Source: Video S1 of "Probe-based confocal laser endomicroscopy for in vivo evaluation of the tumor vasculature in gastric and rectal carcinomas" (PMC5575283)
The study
The authors pass a confocal probe (Cellvizio GastroFlex UHD) through the endoscope in patients with gastric or rectal carcinoma, image the tumour surface live, and score its vessels on four features, each present or absent: leakage, tortuous shape, large diameter and defective blood flow.

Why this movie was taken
It shows representative sequences from one rectal cancer patient, to illustrate how blood flow is judged, which needs moving pictures. The patient received intravenous fluorescein (5 ml of a 10% solution), and images were recorded within the first 10 minutes after injection. Grey levels show fluorescein signal: brighter means more dye, in vessels or in tissue. Red blood cells have no marker of their own. Single round field, hand-held probe in a living patient, so the view may shift; several sequences may be joined. Recorded at 12 frames per second; no clock is printed, and the file's playback speed is not stated. Whether it was taken before or after therapy is not stated. Scale bar 20 µm.

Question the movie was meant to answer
What do the vessels at the tumour surface look like, and how does blood move through them?

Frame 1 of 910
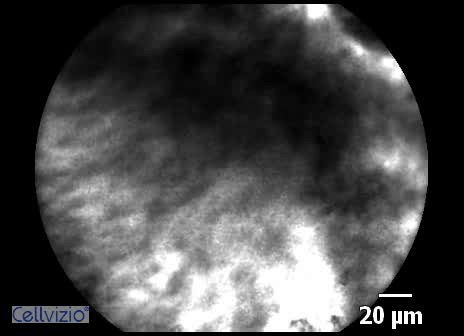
The tissue is the living surface of a rectal carcinoma: malignant epithelium, the stroma beneath it, and the small vessels that feed both. In normal rectal mucosa, slender capillaries form a regular honeycomb around the crypt openings, and red cells pass through nearly in single file. Carcinomas commonly secrete VEGF, which drives hasty growth of vessels that are wide, winding and loosely sealed, so plasma escapes and flow can slow, stall or reverse. Fluorescein travels in the plasma and partly binds albumin; it is small enough to leave even healthy capillaries to some extent, so pooled dye alone does not prove abnormal leakage. Red cells exclude the dye and should pass as dark specks in bright plasma, making them natural flow tracers.

At this moment dye has already reached the tissue but is spread very unevenly. It saturates one broad, ragged patch with no vessel wall around it, which fits dye pooled in stroma, probably from leaky vessels. The adjoining dark expanse is probably dye-poor epithelium, although poor probe contact could also darken it. Faint parallel streaks beside it may be packed elongated cells or stromal fibres. No vessel can be traced with confidence, and a single frame cannot show flow.

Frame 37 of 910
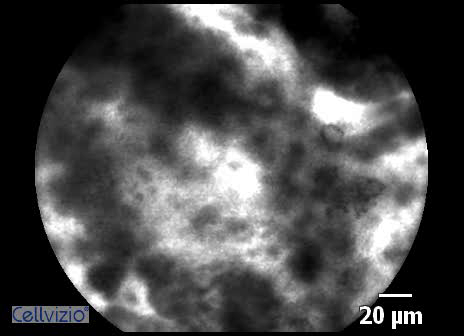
The tumour surface now shows a candidate vessel: a winding, dye-bright band roughly 20–30 µm across, studded with dark specks about the size of red cells. If those are red cells, they lie several abreast, which fits a dilated tumour vessel rather than a capillary. While the view was steady, small groups of specks kept much the same arrangement for about a second (at 12 frames per second), hinting at slow or stalled flow, but no cell can be followed with confidence. The band could also be dye-soaked stroma dotted with unstained cells.

Beside it, the wall-less dye pool spread over neighbouring grey tissue late in the interval. The band blurred at the same time, so a change of imaging depth explains this better than fresh leakage. The same tissue also slid roughly 40 µm beneath the probe in the last half second, ending the flow reading.

The parallel streaks noted earlier disappeared once the view steadied, so they were probably motion smear, not cells or fibres.

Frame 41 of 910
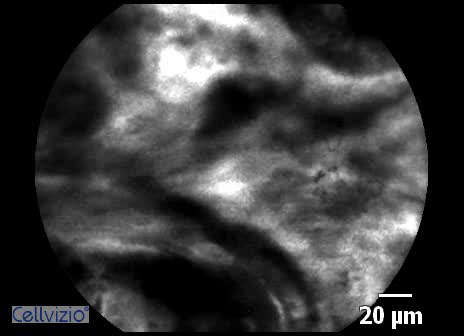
The tumour surface is being moved or sheared under the probe, so this interval shows more of the tissue's architecture but nothing about its blood flow. Within about a third of a second, dark curved bands and a broad dark hollow replaced the mottled tissue, while the bright and dark margin on the opposite side stayed roughly in place but changed shape. That uneven change suggests soft tissue folding or sliding as well as simple drift; vessels do not remodel, nor dye redistribute, this quickly.

The dark bands are unlikely to be perfused vessels, because circulating plasma should carry fluorescein. They are more probably dye-poor epithelium or clefts between folds or glands, although an unperfused vessel cannot be excluded. The bright patches between them have ragged edges and no traceable wall, which still fits dye-soaked stroma. The final consecutive images look identical, probably a repeated frame, so that stillness is not evidence of stalled flow.

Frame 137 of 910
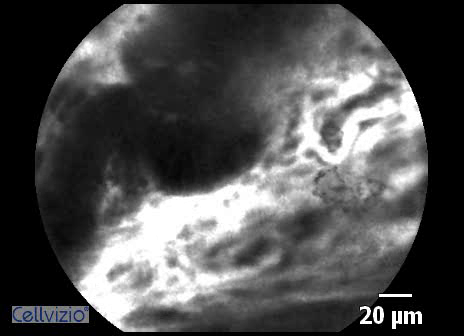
The tumour's dye-rich stroma now shows a plausible vessel: a sharply outlined, fluorescein-filled channel that bends in a tight U, roughly 7–10 µm wide. This suggests a winding but not dilated capillary, although dye lying between cell clusters could look similar. It is clear only at the end, so its flow cannot be judged.

Over the preceding eight seconds the tissue slid beneath the probe. A dark band about 50 µm wide, sharply bordered by bright stroma, is probably dye-poor tumour epithelium or a mucus-filled cleft. Fine arcs in a dark region persisted while shifting, so they are real, perhaps mucus strands or stretched cells. The saturated stroma surrounds dark bodies a few to about 20 µm across, probably cells excluding dye; pooling here fits leakage.

One speck cluster stayed fixed in the field while tissue moved, indicating material on the probe. It lies well away from the speckled band seen at the start, so it does not explain the specks there.

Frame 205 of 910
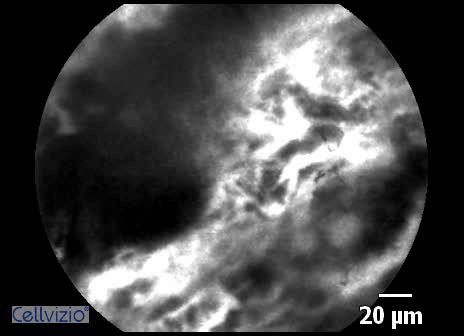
Red cells are probably moving along the tumour's stromal edge, in a narrow course against the dark lobe. For roughly four seconds the tissue held nearly still, and the large dark clumps and an oval body about 40 µm long kept their places. Specks of about 5–6 µm along this edge first held their arrangement for about two-thirds of a second, then changed from one image to the next; one short row resembles stacked red cells. A hold followed by renewed movement suggests unsteady flow. This weakens the earlier reading of the band as simply dye-soaked stroma, although its brightest part is too saturated to show movement. Slight focus changes could also make stromal cells come and go, and no speck can be followed.

The U-shaped channel filled into a bright pocket, then reappeared as a bend as the tissue slid. That suggests a lasting structure cut at different depths, or red cells giving way to plasma, rather than fresh leakage. The sliding also exposed pale rounded bodies up to about 20 µm across, perhaps dye-stained cells or out-of-focus vessel loops, and ended the flow reading.

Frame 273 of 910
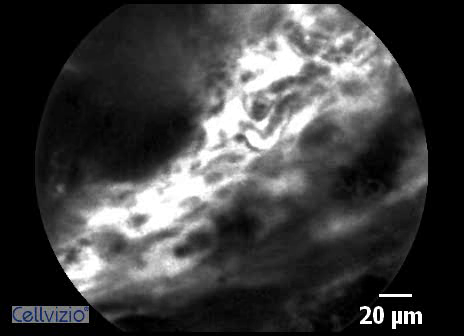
Red cells are probably moving through the U-shaped bend, which strengthens the case for a winding capillary. During three seconds of only slight drift, cell-sized bodies rearranged along three narrow courses: the bend itself, the stromal edge beside the dark lobe, and a granular dark cord above the bright pocket. Dark bodies in the lower band, including one about 10–12 µm long, kept their places among their neighbours as the whole tissue slid. They are probably resident stromal or inflammatory cells that exclude fluorescein, so this stretch reads as cell-filled stroma rather than one wide flowing vessel. A depth change large enough to alter the three courses should have altered these cells too.

A thin dark line edges the bend's outer curve, perhaps flattened endothelium or a fibroblast. The small dark bodies inside the bend gave way to a single larger one, as passing red cells could do. The pale rounded bodies merged into a haze, and a bright rim around dark cells below the band thickened, then blurred; changing depth explains these better than new leakage. No red cell can be followed along any vessel, so direction is unknown.

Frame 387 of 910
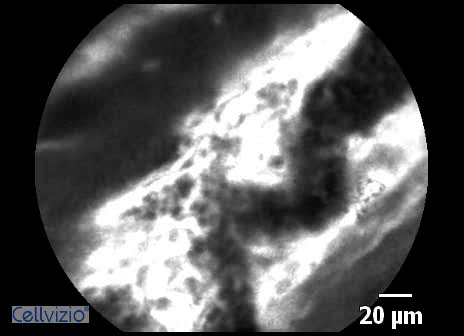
The tumour's stroma probably carries blood in dark, winding cords as well as in bright channels. Above the brightest dye pocket, a granular cord roughly 8–12 µm wide kept its curved course as the tissue slid back and forth, while its grain kept rearranging; so did the U-shaped bend and the course beside the dark lobe. Dark cells in the neighbouring stroma hardly changed, so red cells moving through tortuous vessels explain this better than changing depth. The flow direction cannot be read. Tightly packed red cells can leave perfused plasma darker than dye-soaked stroma.

A ring about 12 µm across and a speck cluster held fixed positions while the tissue moved, so both probably sit on the probe; the specks even persist in the new view.

In the last second the tissue slid quickly, without an obvious cut. On the way, the granular cord ran on into a second, V-shaped bend filled with red-cell-sized grains, so the two probably form one tortuous vessel. Saturated, cell-filled stroma now flanks a granular, angular dark band 20–35 µm wide, possibly a dilated vessel crowded with red cells, possibly dye-poor epithelium. One view cannot show its flow.

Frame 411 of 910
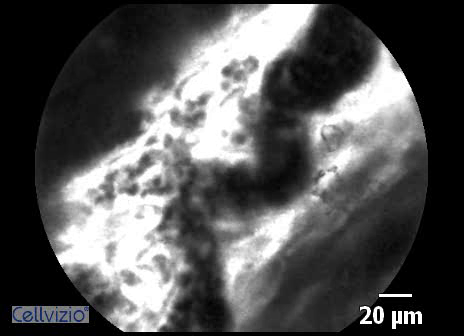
Red cells are probably moving in a stop-and-go pattern through a winding vessel in the dye-bright stroma. Dark rounded bodies about 6–7 µm across lie in a chain along the stromal edge, meet the angular dark band at a junction, and continue as grain in a cord running from it. They held their arrangement for about a third of a second, rearranged from one image to the next for about two-thirds, then held again for about half a second. All three stretches stopped and started together, so they probably share one blood supply. A larger dark cell with a small companion and a thin dark streak kept their places even as the tissue drifted, so focus change alone would probably not explain this. The clump beside the band changed only occasionally, perhaps because its cells sit in a slower pocket. Pulsing pressure, breathing or the probe pressing on the tissue could all interrupt flow, but the movie does not say which.

The angular band kept its outline and a pale spot at its upper bend, which favours dye-poor epithelium over a vessel crowded with moving red cells, though stalled blood remains possible.

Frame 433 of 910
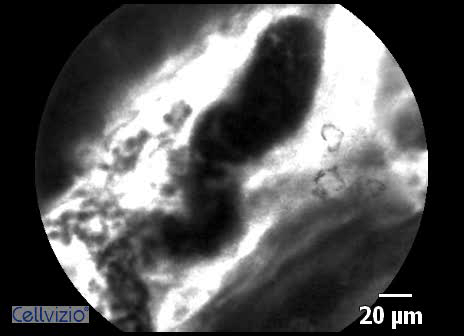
Red cells are probably passing in fits and starts through the winding vessel. For about 1.5 seconds the tissue drifted only slightly, and the grape-like clump beside the angular band changed from about six or seven distinct cells to a smaller, differently arranged group, while the dark cell and small companion below it stayed put. Where the chain of cells along the stromal edge meets the granular cord, dark grains first crowded together, then thinned as pale gaps opened, as packed red cells giving way to plasma would do. After about a second of rearrangement, the chain, junction and cord all held still together for roughly half a second. In one step before that pause, cells in the chain moved about 6 µm away from the junction within a sixth of a second, or roughly 35–40 µm per second; most steps are too disordered to read. The vessel may be 20–25 µm wide, and small depth changes may contribute.

The tissue then slid about 50 µm, showing that the angular band ends in a rounded, apparently blind tip. That further favours dye-poor epithelium or a gland over a vessel, though a vessel could also dip out of the plane.

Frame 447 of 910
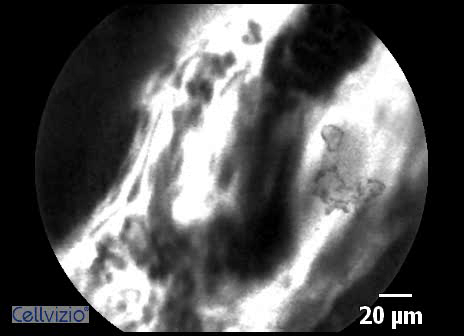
Red cells probably kept shifting in the winding vessel: during the first 0.4 seconds, while the tissue was nearly steady, grains in the granular cord and at its junction rearranged, whereas the grape-like clump largely held its form and the dark cell and its companion stayed put. Flow therefore seems uneven between neighbouring stretches. Direction and speed are unreadable here.

The tissue then slid, exposing about 70 µm more of the cord and dye-saturated stroma scattered with dark bodies, probably resident or inflammatory cells, though extravasated red cells are possible. The angular band's lower end blends into this cord, and fine grain now shows in its upper part. That reopens the possibility of one dilated channel packed with slow or stalled red cells, though epithelium could look granular too.

In the last sixth of a second the band's lower limb roughly doubled in length while the specks on the probe kept their shape. Movement during line scanning, perhaps with real stretching, probably also drew out the streaks and spindle shapes, so they are weak evidence for fibres or endothelium.

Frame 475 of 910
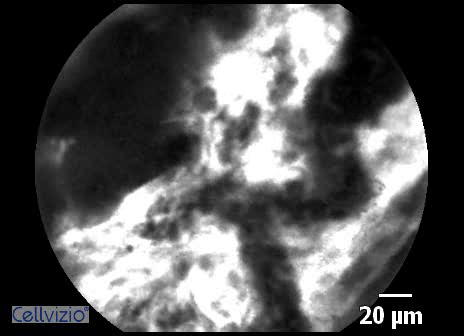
The tumour's dark band now looks anatomically joined to the granular cord, making a branching structure. As the tissue slid over the last second, the band's lower end met a grainy side arm and a second limb about 30 µm wide. This could be a junction of dilated, winding vessels crowded with red cells, but branching epithelial folds remain possible. The band's upper part favours epithelium or a gland: it is almost black, about 45 µm wide, blunt-ended and separated from a neighbouring lobe by a thin dye-filled cleft. The two parts may even be different tissues overlapping in the optical section.

The drawn-out limb returned to a short bend within half a second, confirming temporary distortion rather than tissue change.

During roughly 1.2 seconds of near stillness, a pair of dark cells in the bright stroma kept its place while grains in the cord rearranged, held for about a third of a second, then rearranged again, consistent with stop-and-go red-cell flow. The pair later broadened into one body as the tissue shifted, so changing depth also contributes; no cell shows flow direction.

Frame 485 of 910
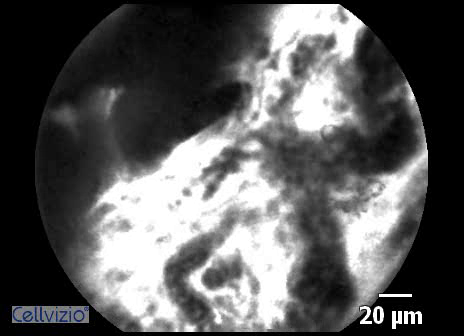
The tumour's stroma now reveals much more clearly the V-shaped bend glimpsed during the earlier slide: a smooth, sharply edged cord about 15 µm wide. Tissue sliding in the first 0.4 seconds brought it into focus, and it then held its shape. A tortuous, somewhat dilated vessel carrying crowded red cells would look like this, darker than the dye-soaked stroma, and red-cell-sized grains filled this bend when it passed before. Its interior is now even grey, so the cells could be moving too fast to resolve or be packed and stalled. Its upper end fades toward the broad limb through pale bodies, hinting at a connection just out of plane.

The grainy side arm went from a loop to a tapered clump about 30 µm long within a sixth of a second. During the final third of a second its cells kept their arrangement almost exactly as the tissue drifted. Red cells that briefly stop would do this, and it matches the stop-and-go pattern seen before; cells lying outside a vessel could also stay put.

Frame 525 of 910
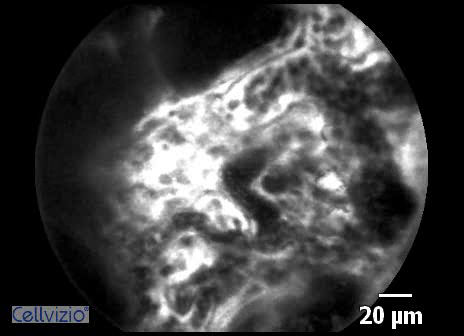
Red cells are probably surging, pausing and reversing in the side arm beside the broad limb. After a brief hold, its cells moved away from the junction by about 11–12 µm per sixth of a second, or roughly 65–75 µm per second, then stopped again within a third of a second. Later they made several more moves of 6–10 µm per sixth of a second in the same direction, and in the final steps about 10 µm back toward the junction. Between steps the arm often changed too much to follow, so its average direction is unknown. For about a second of this, the V-shaped cord and the dark body in its bend stayed almost unchanged, and stromal cells nearby kept their places, so depth changes cannot account for most of it. Red-cell groups in bright plasma would do this, with poorly driven flow.

The V-shaped cord now bends again into a narrower dark stretch, giving a serpentine course that fits a tortuous vessel. Pale pinpoints briefly dotted its interior, perhaps plasma gaps among packed red cells, but none can be followed.

The stroma dimmed nearly everywhere, revealing more dark cells and a persisting bright pocket. Changed depth, contact or gain explains this better than dye clearance or fresh leakage.

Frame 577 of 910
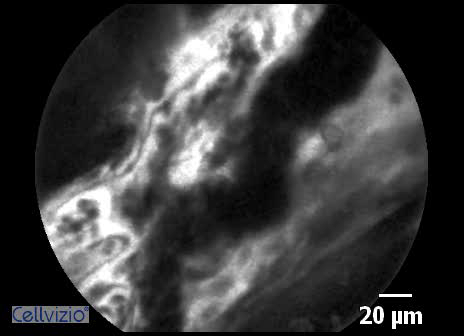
Red cells are probably moving to and fro in the side arm. For about 1.4 seconds, the paired dark cells in the stroma, a thin streak along its margin and the serpentine cord kept their arrangement while the arm's dark bodies, 5–7 µm wide, regrouped from columns into a grape-like cluster, then a ragged one. Early in this spell the bodies moved about 8 µm away from the junction in a sixth of a second. They then came back toward it by about 8, 6 and 2.5 µm in successive steps, stopped, and set off again in the same direction. That slowing, halt and change of direction is hard to explain by focus, because the neighbours did not move with it. Flow driven too weakly to keep one direction would look like this, though probe pressure may contribute.

The cord now traces a continuous S around dye-bright pockets, 15–18 µm wide, strengthening the case for a tortuous, somewhat dilated vessel. Its fine grain suggests crowded red cells, but none can be followed.

A thin dye-bright strand crosses the adjoining dark expanse from the stroma, perhaps a septum between epithelial lobes.

In the last 0.7 seconds the view moved along the same tissue. What may be the broad limb is here smooth, nearly black and 30–50 µm wide; if so, my reading of it as a red-cell-packed vessel weakens in favour of epithelium or a cleft.

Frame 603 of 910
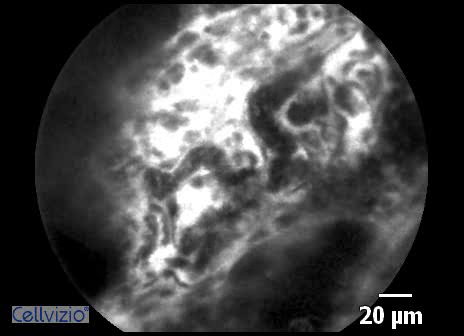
The tumour's broad dark band now looks even less like a blood vessel. During about three quarters of a second of near stillness it stayed smooth, almost black and 40–50 µm wide, with a blunt end capped by a thin dye-bright line. This matches the blunt structure seen earlier and favours dye-poor epithelium or a gland, or a mucus-filled cleft, although a vessel without circulating dye cannot be excluded. Beside it, a hooked row of dark cells broke into a clump and a short column, consistent with red cells shifting slowly or in batches, though focus may contribute.

The tissue then slid, bringing the serpentine cord back with its tight V. A second arched stretch, about 15 µm wide, nearly meets its lower end and curves over the same bright dye pocket that lay below the granular cord earlier. It is therefore probably that cord again, and both stretches belong to one long, tortuous vessel. Their interiors are grey and grainy, as crowded red cells would appear, but no flow is readable in this short view. The surrounding stroma is saturated with fluorescein and scattered with separate dark cells, which fits leakage without locating a leak.

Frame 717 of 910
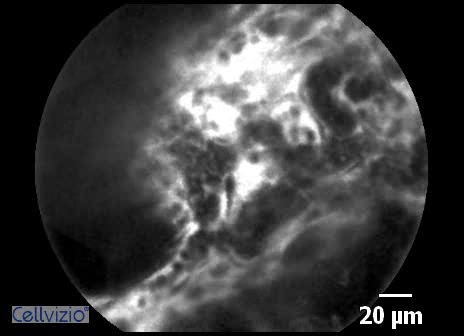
Red cells probably packed into a stretch beyond the arch, where the U-shaped bend was seen earlier, changing it from loose columns separated by plasma to a broad, crowded mass. The columns first regrouped into a grape-like cluster, and the arched stretch also briefly showed rounded bodies inside, supporting blood there too. A finely granular patch about 30 µm wide and 50 µm long then took shape and lasted more than four seconds. Its grain kept changing while an adjacent dye-bright slit and dark streak remained and nearby stromal cells barely changed, consistent with slow, sludging flow in a dilated channel; direction is unreadable. Much of the old bright lumen there became dark, as if plasma had given way to cells.

Depth also changed: the S-shaped cord shortened to a hook and the arch became an isolated dark oval, so crowding may partly reflect a different optical section.

A dye-bright rim now borders the smooth dark lobe, favouring an epithelial edge against stroma. Dark bodies 5–6 µm wide line it and rearranged over time while stromal cells kept their places, so they are probably red cells in a capillary along the lobe.

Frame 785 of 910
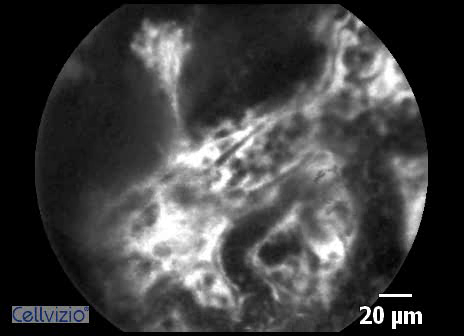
Red cells are probably passing in irregular batches through the side arm, which now looks more like a dilated vessel. Two roughly parallel borders, one carrying the dark streak, enclose a channel about 20 µm wide. Over nearly four seconds the streak moved only with the tissue, while the dark bodies beside it went from a loose cluster to a ring, then to scattered single cells in dye, and finally to a crowded mass. The bodies were mostly rearranged within a sixth of a second, yet several times held almost still for one such step, while stromal cells alongside barely changed. Stop-and-go flow explains this better than depth, although the changes are too abrupt here to give a dependable direction.

Midway, the cord appeared to continue through the arch toward the granular patch, strengthening the case for one long, tortuous vessel.

A dye-bright strand from the stroma flares into a fan between two dark lobes. It did not visibly spread, which fits a stromal septum between epithelial lobes better than an active leak, though a dye-filled cleft is possible.

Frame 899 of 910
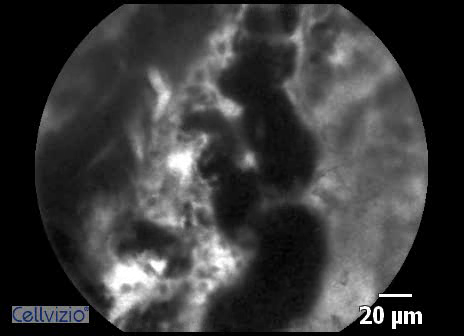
The stroma now in view shows no convincing blood flow, so most of its dark bodies are probably resident or inflammatory cells. Over nearly five seconds, a dark cell beside the small triangular dye pocket, the bodies along the neighbouring dark lobe and the curled grains at the end of an arched dark band, roughly 10 µm wide, all kept their arrangement as the tissue drifted. Stalled or extravasated red cells remain possible, and if the arched band is a small vessel, its blood is not moving.

The tumour first slid quickly, taking the side arm and serpentine cord out of view. The smooth, nearly black lobes now exposed, about 45 µm wide and blunt-ended, are divided by thin dye-bright septa, favouring dye-poor epithelium or glands over dilated vessels. They may continue the broad limb, which would further weaken its vascular reading.

The saturated pockets did not visibly spread, consistent with earlier leakage. A bright band across the lobes from the stroma faded while small stromal cells sharpened, probably through changed depth rather than dye clearance.

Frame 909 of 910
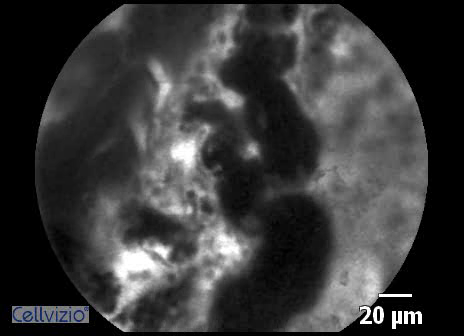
The stroma still shows no readable blood flow as the sequence ends; over about 0.8 seconds its cells mostly rode along with the tissue, which drifted some 6–7 µm. Two dark bodies beside the neighbouring lobe, roughly 6–8 µm across, kept their places and became more distinct. That favours resident or inflammatory cells, or stalled or extravasated red cells, over circulating ones.

The curled grains at the end of the arched band also moved with the tissue and kept their arrangement, so nothing there reports moving red cells. A slender dark streak, 15–20 µm long, sharpened as the triangular dye pocket beside it shrank, and two small dark bodies in the brightest pool blurred together. A slight change of depth explains all three; the streak may be a spindle-shaped stromal cell.

The smooth dark lobes kept their outlines, still favouring dye-poor epithelium or glands. The dye pools remain consistent with earlier leakage, but this interval shows no active leak and adds no evidence of flow.

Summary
A rectal carcinoma is fed by vessels in its stroma. Plasma carries fluorescein through them, red cells exclude it, and dye that escapes pools between stromal cells. Times and speeds assume 12 frames per second.

Dye had already pooled unevenly at the start (0–3 s). From 11–31 s a U-shaped bend, a granular cord and a course beside a dark lobe kept rearranging while neighbouring stromal cells stayed put, so all three probably carry blood. At about 32 s the tissue slid quickly, without an obvious cut, and the cord ran on into a V-shaped bend, making one tortuous vessel 10–20 µm wide. At 32–37 s cells at a junction and its branches stopped and restarted together. At 40–48 s red-cell groups in a side arm surged, halted and went back. Crowded cells filled a patch beyond the cord at 55–60 s, and the side arm stayed irregular at 61–65 s. The tissue then slid to stroma with no readable flow and smooth dark lobes, probably epithelium or glands. Dye pools never visibly spread.

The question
Largely answered for shape and steadiness of flow. The vessels are tortuous and probably somewhat dilated: the serpentine cord (frames 379–603) and the roughly 20 µm side arm (frame 785). Blood in the side arm stops, starts and reverses, best seen in frames 389–429, 481–523 and 553–569; readable steps ran at roughly 15–75 µm per second, while many others could not be followed. Average direction and speed remain unknown, and probe pressure could contribute. This agrees with the authors' caption, which calls the flow defective and gives the patient the full angiogenic score of 4; the same group reports defective flow in only 5% of 57 gastric cancers (PMC6584847). Dye-soaked stroma fits leakage, but no leak site was seen, and fluorescein also leaves healthy capillaries. No marker identifies vessel walls or red cells. Frames 827–909 add no convincing flow.

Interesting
1. Several connected stretches stop and restart together within about half a second (frames 389–429). Weak driving pressure, pulsation, upstream plugging or probe compression could do this. Moderate to high confidence in the pattern, low in the cause. Test by recording heartbeat, breathing and contact force with the movie; in an animal tumour, track labelled red cells without contact.

2. The probable vessels are darker than the surrounding stroma, and the V-shaped cord was grainy at frames 379–381 but evenly grey later. Crowded red cells may displace plasma, and its even interior could mean fast or stalled cells. Moderate confidence. Test by imaging from dye arrival, faster imaging at fixed depth, and CD31 staining of a matched biopsy.

3. Smooth lobes stay nearly black beside saturated stroma, divided by thin bright septa (frames 603, 899–909). Tumour epithelium may still restrict dye entry, or mucus may fill these spaces. Moderate confidence that they are not perfused vessels, low for the mechanism. Test matched biopsies for E-cadherin, claudins and mucin, and follow dye entry over time.

